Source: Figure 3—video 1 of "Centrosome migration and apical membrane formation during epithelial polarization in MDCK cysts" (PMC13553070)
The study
The authors grow single MDCK cells (dog kidney epithelial line) in Matrigel, a 3D extracellular matrix gel, and film them as they divide into two-cell cysts. They ask how centrosome position, apical membrane formation and polarity proteins relate to one another.

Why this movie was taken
Removing centrosomes with the drug centrinone stops normal cells from cycling through p53, so the authors made a p53-knockout line that keeps dividing. This movie shows a p53-knockout cell without centrinone, as the comparison for wild-type cells and for centrinone-treated p53-knockout cells. Magenta is PACT-mKO1, a centrosome marker; green is EGFP-Gp135, an apical membrane protein; blue is SiR-DNA, marking DNA. Single panel, 3D view of a spinning-disk confocal stack (0.5 µm z steps) in a grid box. One time point every 5 min, 21 in all; clock in hours:minutes from 00:00, the first frame of anaphase onset, to 01:40. Scale bar 10 µm.

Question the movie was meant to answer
In a dividing cell lacking p53, where are the centrosomes and Gp135 over time, relative to the nuclei and to each other?

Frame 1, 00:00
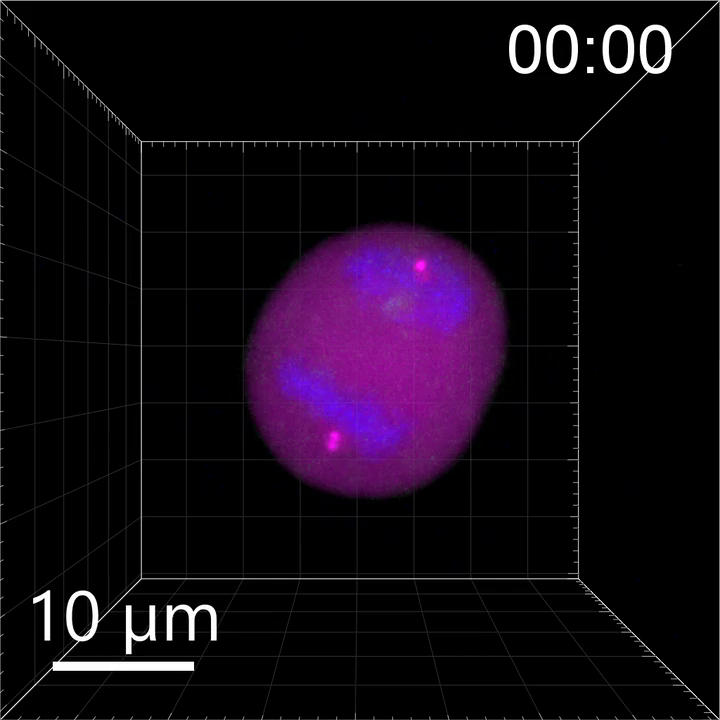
A single MDCK cell is in anaphase, about to become the two founding cells of a cyst. In this epithelial line, two daughters embedded in matrix normally build a shared apical membrane where they meet, by delivering apical proteins such as Gp135 (podocalyxin) to that site, and this later opens as the lumen. Centrosomes organise microtubules that could guide such delivery, so the study asks how their position relates to where the apical membrane forms. This cell lacks p53 but keeps its centrosomes, which tests whether p53 loss alone disturbs the sequence.

The spindle has worked as a bipolar machine: SiR-DNA shows two separated chromatid sets, roughly 10 µm apart in this view, each with a PACT-marked centrosome. The lower centrosome lies on the outer, polar side of its chromatin and resolves into two close spots, probably its two centrioles. The upper one overlaps its chromatin in projection, so its depth is uncertain. The diffuse PACT-mKO1 signal is probably a cytoplasmic pool, and it fills one rounded cell with no clear cleavage furrow yet.

Gp135 marks no apical domain; only a faint patch near the upper chromatin stands out, perhaps internalised vesicles. Polarity therefore has still to be established, with the centrosomes starting at opposite poles, away from the future cell–cell contact.

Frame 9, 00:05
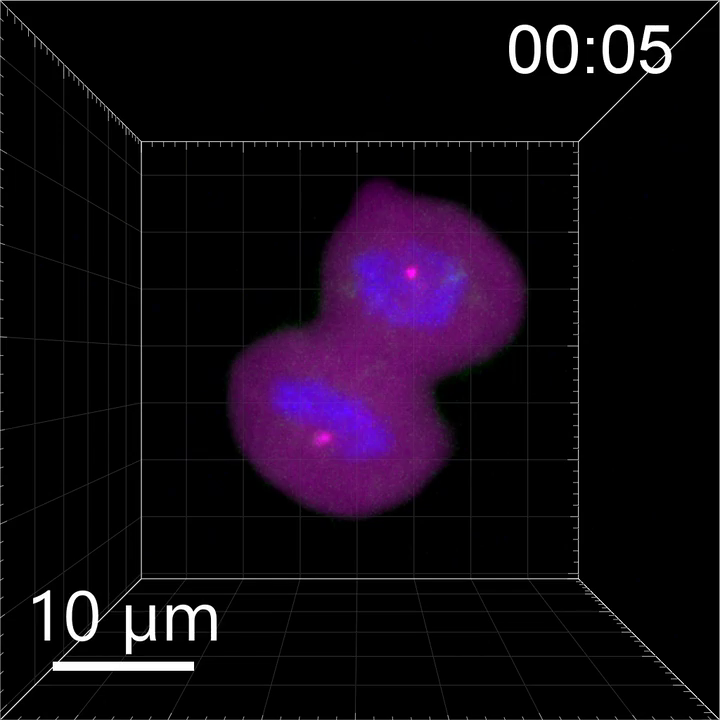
The cell is now in cytokinesis: a furrow has closed in between the two chromatid sets, pinching the round cell into a dumbbell still joined by a broad neck, nearly 10 µm wide in this view. In animal cells, anaphase spindle signals activate RhoA at the equator and a contracting actomyosin ring draws the membrane in, so that is probably the motor here. The bulge at the upper pole could be a bleb, where ring-driven pressure pushes out a weaker cortex.

The chromatin sets and their centrosomes have barely separated further, so most chromosome separation preceded this furrowing. The lower centrosome remains on the polar side of its plate-like chromatin. The upper chromatin now looks like an open ring around its centrosome, as expected if that set is viewed nearly along the spindle axis.

Gp135 remains in faint scattered patches and a thin trace at the furrow surface, without a focus between the daughters. Division is thus ahead of both centrosome repositioning and apical assembly.

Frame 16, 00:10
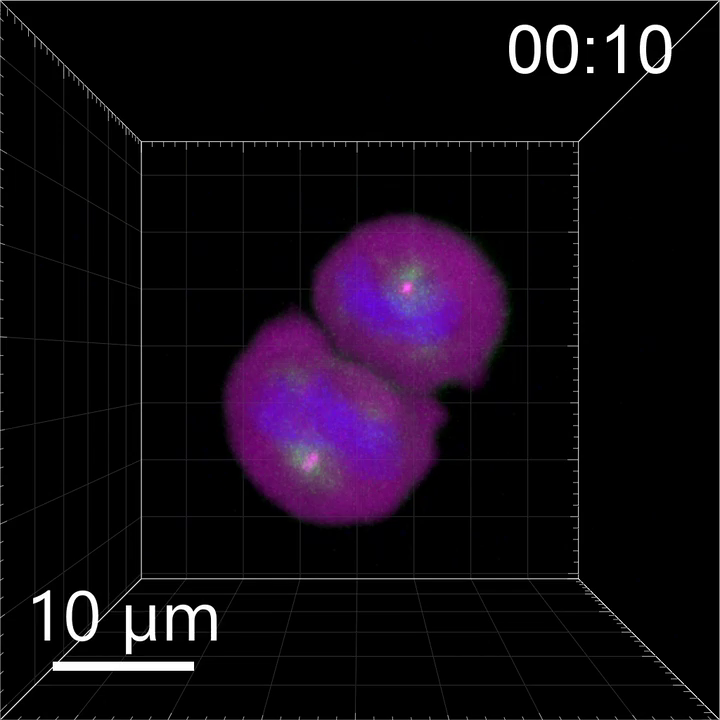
The furrow has ingressed almost fully, and the two daughters are now pressed together along a thin dark boundary. They may still share a fine intercellular bridge that this view cannot resolve. The upper bleb has retracted, as expected when the cortex recovers. The chromatin is broader and more diffuse, consistent with decondensation and early nuclear reformation.

The main change is in Gp135, which has gathered as a cloud around the PACT-marked centrosome in each daughter. This is probably scattered vesicles carried along microtubules toward their minus ends by dynein. In other work on MDCK cells, Gp135 passes through Rab11-positive recycling endosomes, so these clouds may be that compartment. Smaller patches elsewhere near the chromatin suggest that collection is incomplete.

Both centrosomes still sit on the side of the chromatin away from the contact, about 14 µm apart in projection, so they have not begun to approach each other. Gp135 is therefore concentrating at the centrosomes before any apical focus appears at the new contact.

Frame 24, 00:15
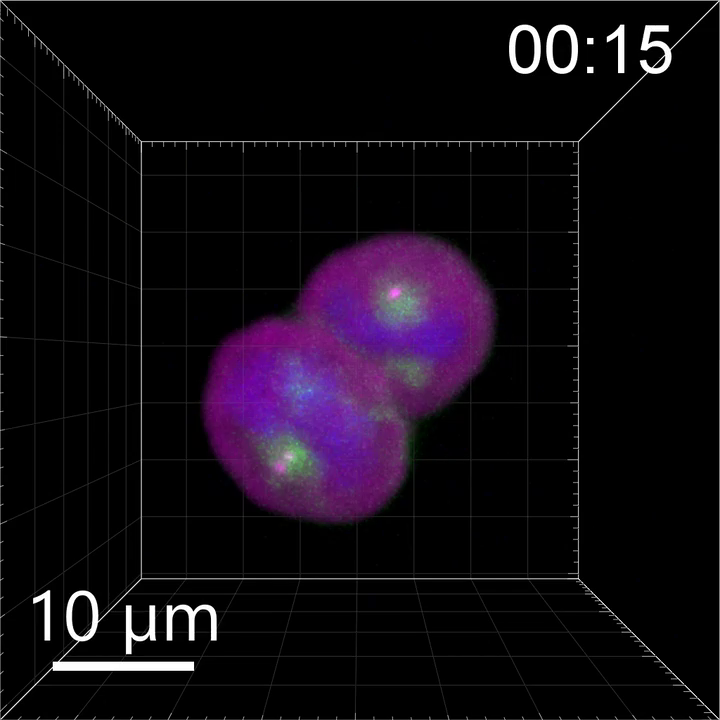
The daughters are now gathering Gp135 in two kinds of place: around each centrosome, and near the new contact. The pericentrosomal clouds have brightened, by roughly 15% around the upper centrosome and 40% around the lower, while staying about 3 µm across, which supports continued vesicle collection there, probably by dynein. A second patch has strengthened on the contact-facing side of the upper chromatin, with fainter ones in the lower daughter. I earlier read such patches as incomplete collection, but their growth suggests a separate pool, perhaps held on remaining midzone microtubules near the midbody. In other MDCK work the midbody marks where the apical membrane starts (PMC4976216), but it is unlabelled here.

A thin Gp135 arc has also appeared along the lower daughter's outer surface beside the contact. It could be protein still on the matrix-facing membrane: in other MDCK cysts podocalyxin starts partly on the plasma membrane and is taken into recycling compartments by telophase (PMC4822036).

The centrosomes remain on the far side of the chromatin, still about 14 µm apart in projection, so Gp135 is nearing the contact before they do. It has not yet formed a single focus between the cells.

The daughters have rounded out and closed the dark gap, as expected from cortical relaxation and cadherin adhesion. Both chromatin sets are dimmer, and the lower one covers more area, consistent with further decondensation.

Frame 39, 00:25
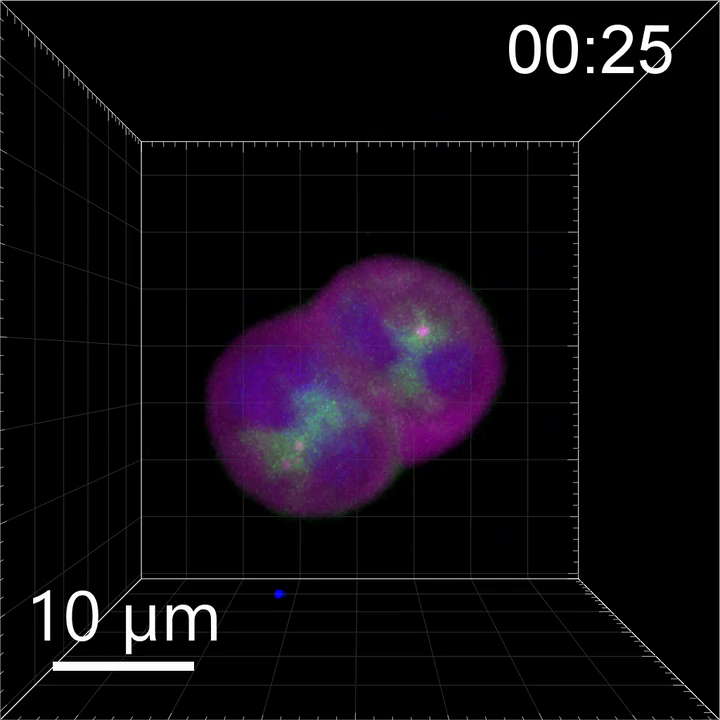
Each daughter has begun to bring its Gp135 store and centrosome inward. The centrosomes have closed from about 14 to 12–13 µm apart in projection, most of it in the first five minutes. Rotation of the pair could contribute to so small a change, but a true approach would fit dynein at the contact cortex pulling on astral microtubules.

In both cells the pericentrosomal and contact-side Gp135 pools now join into one band, so the separate pools I described may be parts of one endosomal compartment. The band passes between two chromatin lobes in each cell. These are probably parts of one notched or ring-shaped nucleus, as the open ring at 00:05 suggested, leaving a path toward the neighbour, although overlap in depth could mimic this.

The lower centrosome's two spots have moved from roughly 1 to 1.5 µm apart, consistent with centriole disengagement after mitosis. Gp135 still leads the centrosomes toward the contact, without a sharp apical focus there.

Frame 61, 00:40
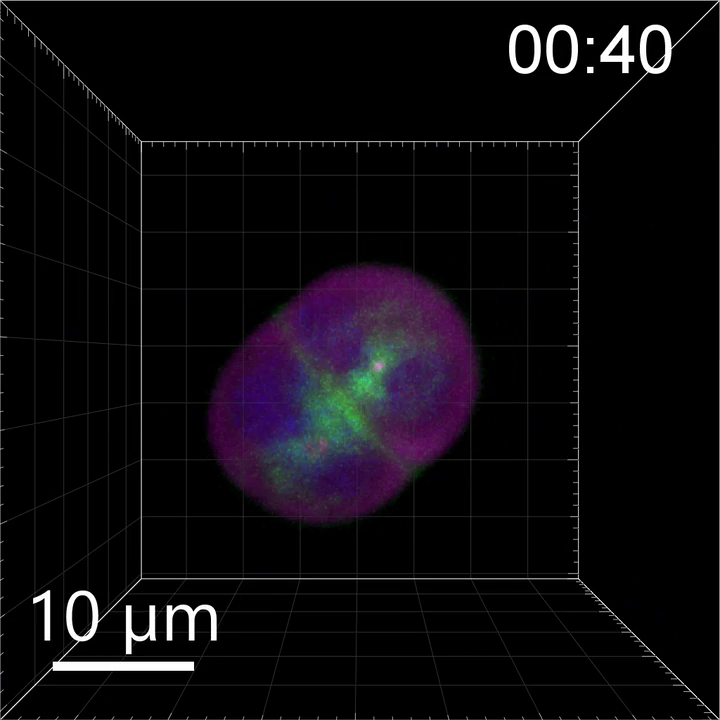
The daughters are now delivering Gp135 to their shared contact: a bar lies along the middle of the boundary, with a fainter trace toward its edges. This is the first sharp apical focus in this movie, probably vesicles docking and fusing at the apical initiation site, though fluorescence cannot separate membrane-inserted Gp135 from vesicles just beneath it.

The centrosomes have closed from about 12 to 7 µm apart in projection, mostly after 00:30; the 00:35 image repeats 00:30, so finer timing is lost. Each has moved closer to the contact and lies in the gap between chromatin lobes, within the Gp135 trail. Cortical dynein pulling on microtubules could drive this. The pair has also compacted, its outer cleft becoming shallower as adhesion probably spreads, and this or rotation may contribute.

Gp135 thus reaches the contact before the centrosomes, despite p53 loss. The lower centrosome's two spots are close again, so their earlier spacing was weak evidence for disengagement.

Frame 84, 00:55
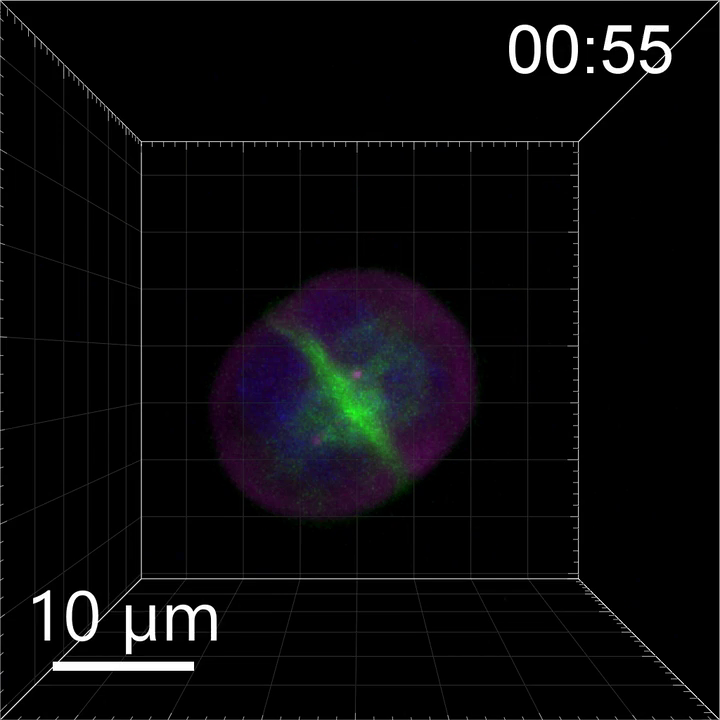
The daughters have now moved much of their Gp135 from internal stores to the shared contact. The apical focus lengthened quickly, from a bar about 5 µm long to a band of 8–9 µm already by 00:45, with fainter ends reaching the contact's edges. By 00:55 it is no longer, but brighter and sharper, narrowing from about 5 to 3 µm as the flanking stores empty into it or disperse. The cloud around the upper centrosome has thinned, and a weak haze remains in both cells. Continued vesicle docking and fusion would explain this exchange, though new synthesis could contribute. Without a junction marker, the band's ends could be apical membrane or Gp135 spread along lateral membrane. No opening shows within it, so no lumen is resolved.

The centrosomes have closed from about 7 to 5.5 µm apart in projection. The upper one has already reached the edge of the Gp135 band, little more than 1 µm from its midline, but the lower one is still about 3 µm away and has made little net advance, so the daughters need not be moving in step. The 00:50 image repeats 00:45, which hides the finer timing. Gp135 therefore enriches strongly at the contact with only one centrosome close to it.

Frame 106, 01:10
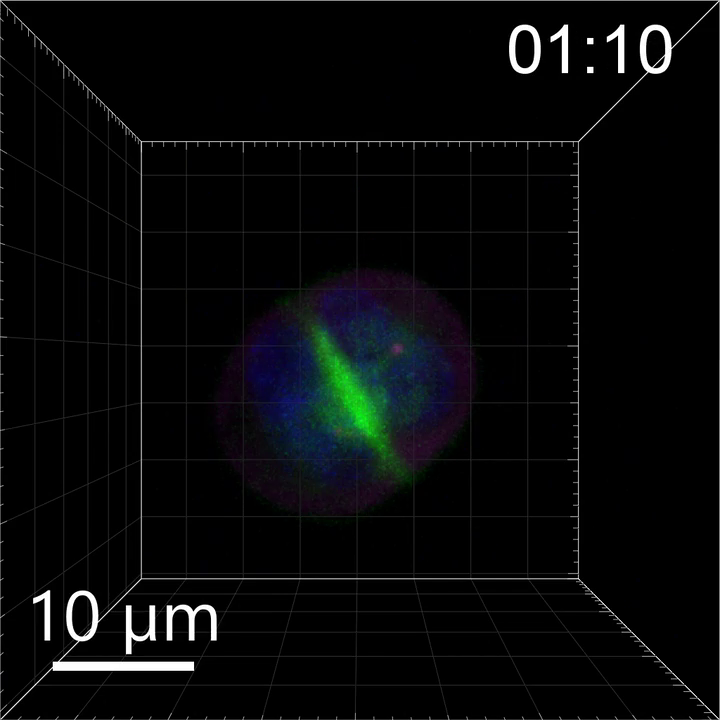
The daughters are keeping and narrowing their apical focus even though one centrosome has moved away from it. Gp135 is now a slightly slimmer band, about 2.3 instead of 2.8 µm across and much the same length and peak brightness, tapered at its ends and weaker at one edge of the contact, so apical material is probably being held centrally rather than spreading along the whole boundary. Haze inside both cells suggests that a vesicle pool remains, and no lumen is resolved.

The image at 01:00 repeats 00:55, so the first change is seen at 01:05. The centrosomes had then closed from about 5.5 to 5 µm apart in projection, before separating to roughly 7 µm in the last five minutes. The lower one, now faint, has advanced to about 2 µm from the contact, while the upper one has gone from about 2 to 4 µm away and overlaps the waist of its nucleus, between the two lobes. Fluctuating microtubule pulling could explain this, and in other epithelial cells centrioles can travel to the intercellular bridge and back along the same path (PMC2893098). In-plane rotation is a weaker explanation, because the band keeps its angle and the upper nucleus shifts by less than 1 µm during this step, although tilt in depth remains possible. If real, the retreat shows that centrosome approach is not steady and that the Gp135 focus does not require both centrosomes to stay close.

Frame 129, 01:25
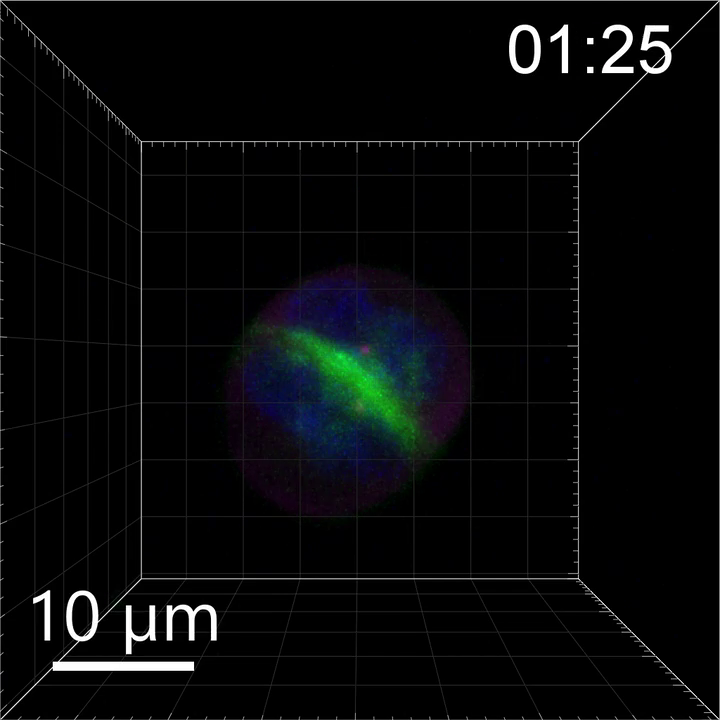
The daughters have brought their centrosomes back toward the shared apical focus, so the upper one's apparent retreat at 01:10 was temporary or partly a projection effect. The pair closes steadily from about 7 to 6 to 5.5 µm, then to about 4 µm by 01:25. The upper centrosome stays 3 µm or more from the band's midline through 01:15 and 01:20, so its retreat lasted several images, and it covers most of the final step, moving to the edge of the Gp135 band, while the lower one stays close on the opposite side. The centrosomes now face each other across the band, each on the contact side of its nucleus. Dynein anchored at the apical cortex could pull them there.

The contact also turns by roughly 20° in this view and bows toward the upper daughter, most clearly at 01:20. Rotation of the doublet and shifting tension or pressure between the cells are likely causes. Gp135 persists through this movement, as expected for a retained domain, with no resolved lumen. Without p53, strong Gp135 enrichment still precedes the centrosomes' close pairing.

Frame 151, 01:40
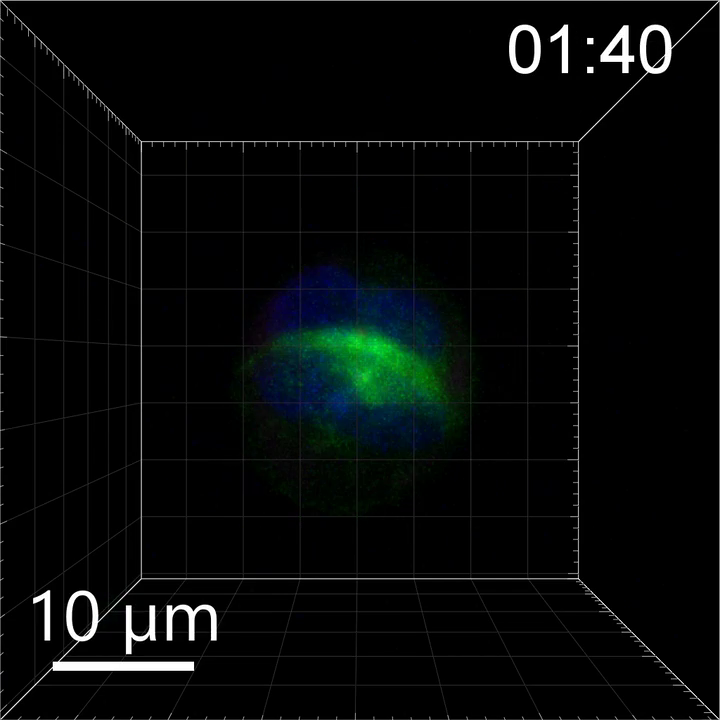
The daughters now hold both centrosomes at their shared apical domain. The pair measures about 4, 5 and then 3 µm apart in projection through 01:35, with the upper centrosome entering the edge of the Gp135 band and the lower one reaching its opposite face. At 01:40 both PACT spots are very faint but still present, again about 3 µm apart: the upper one at the band's edge, the lower one within the Gp135 signal on the lower daughter's side. Their fading accompanies loss of the whole PACT signal, so it need not mean that the centrosomes are losing PACT.

The Gp135 band has widened from about 3 to 4 µm at its centre and become a crescent extending into the lower daughter. Continued delivery could enlarge the domain, and a local bright spot coincides with the lower centrosome, so it may be vesicles gathered there. However, the doublet has turned about another 20°, and tilting a disc-shaped contact would also broaden it in view. The signal dips modestly between the bright spot and the crescent's main edge, but no dark lumen is resolved.

Thus this p53-knockout cell still concentrates Gp135 strongly at the contact before both centrosomes settle there, so p53 loss did not prevent polarization here. This untreated movie cannot show whether centrosomes are required.

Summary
A dividing MDCK cell builds a shared apical membrane where its daughters meet, probably by carrying Gp135 vesicles along microtubules and fusing them at the contact. From anaphase (00:00), the p53-knockout cell furrowed by 00:05 and formed two closely apposed daughters by 00:10. Gp135 was first faint and scattered, then gathered around each centrosome at 00:10, with contact-side patches growing by 00:15. At 00:25 these pools joined into bands passing between the lobes of each nucleus. By 00:40 Gp135 formed a bar about 5 µm long at the contact, which lengthened to 8–9 µm by 00:45 and then brightened and narrowed by 00:55 while the internal stores thinned.

The centrosomes approached more slowly and unevenly, from about 14 µm apart at 00:10 to 7 µm at 00:40 and 5 µm by about 01:05. They separated to 7 µm at 01:10, then closed to about 3 µm by 01:35 and stayed there at 01:40. Dynein pulling could drive this approach, but no motor or microtubule was labelled. The Gp135 domain persisted while the doublet turned, and no lumen was resolved.

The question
The movie answers this partly: the order is clear for one cell, but the exact positions are not. Centrosomes began near the spindle poles and, at 00:10, lay on the far side of the chromatin, surrounded by Gp135. At 00:40 they sat between nuclear lobes, each 3–4 µm from the contact that Gp135 already marked. The upper centrosome reached the band's edge by 00:55, the lower one later. At 01:10 Gp135 was strong although the upper centrosome had moved back over the waist of its nucleus. From 01:25 both lay beside or within the apical band, on the contact side of their nuclei.

Projection, rotation, three repeated images (00:35, 00:50, 01:00) and fading PACT signal limit distances and timing. In the study's wild-type movie Gp135 likewise lines the contact by 00:15–00:20, before the centrosomes flank it. In its centrinone-treated p53-knockout movie, faint Gp135 lines the contact and part of the outer surface by 00:20–00:25, and a compact bright patch stands out only at about 01:25–01:35. These are single cells, and the treated one divides very unequally.

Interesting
1. Gp135 gathers both around centrosomes and near the contact (00:10–00:15). The contact-side pool could reach the apical site without passing through the centrosome. I am confident of the patches, but unsure of their routes. Photoconvertible Gp135, imaged with Rab11 and microtubule markers, could trace each pool.

2. The nuclei look notched or lobed, with the centrosome and Gp135 in the gap (00:25–00:40). Chromatin arranged as a ring around the spindle axis could leave a passage that spares the centrosome a detour. I am moderately sure of the gap, since depth overlap could mimic it. Isotropic imaging with a nuclear-envelope marker, then altering nuclear shape, would test this.

3. The upper centrosome retreats at 01:10, stays back through 01:20 and returns by 01:25, while the apical band persists. Once formed, the domain may not need both centrosomes close by. Confidence in the retreat is moderate: it spans three images and the contact did not turn as it began, but tilt in depth could still imitate it. Three-dimensional tracking relative to the contact, with laser ablation of one centrosome after 00:55, would test this.

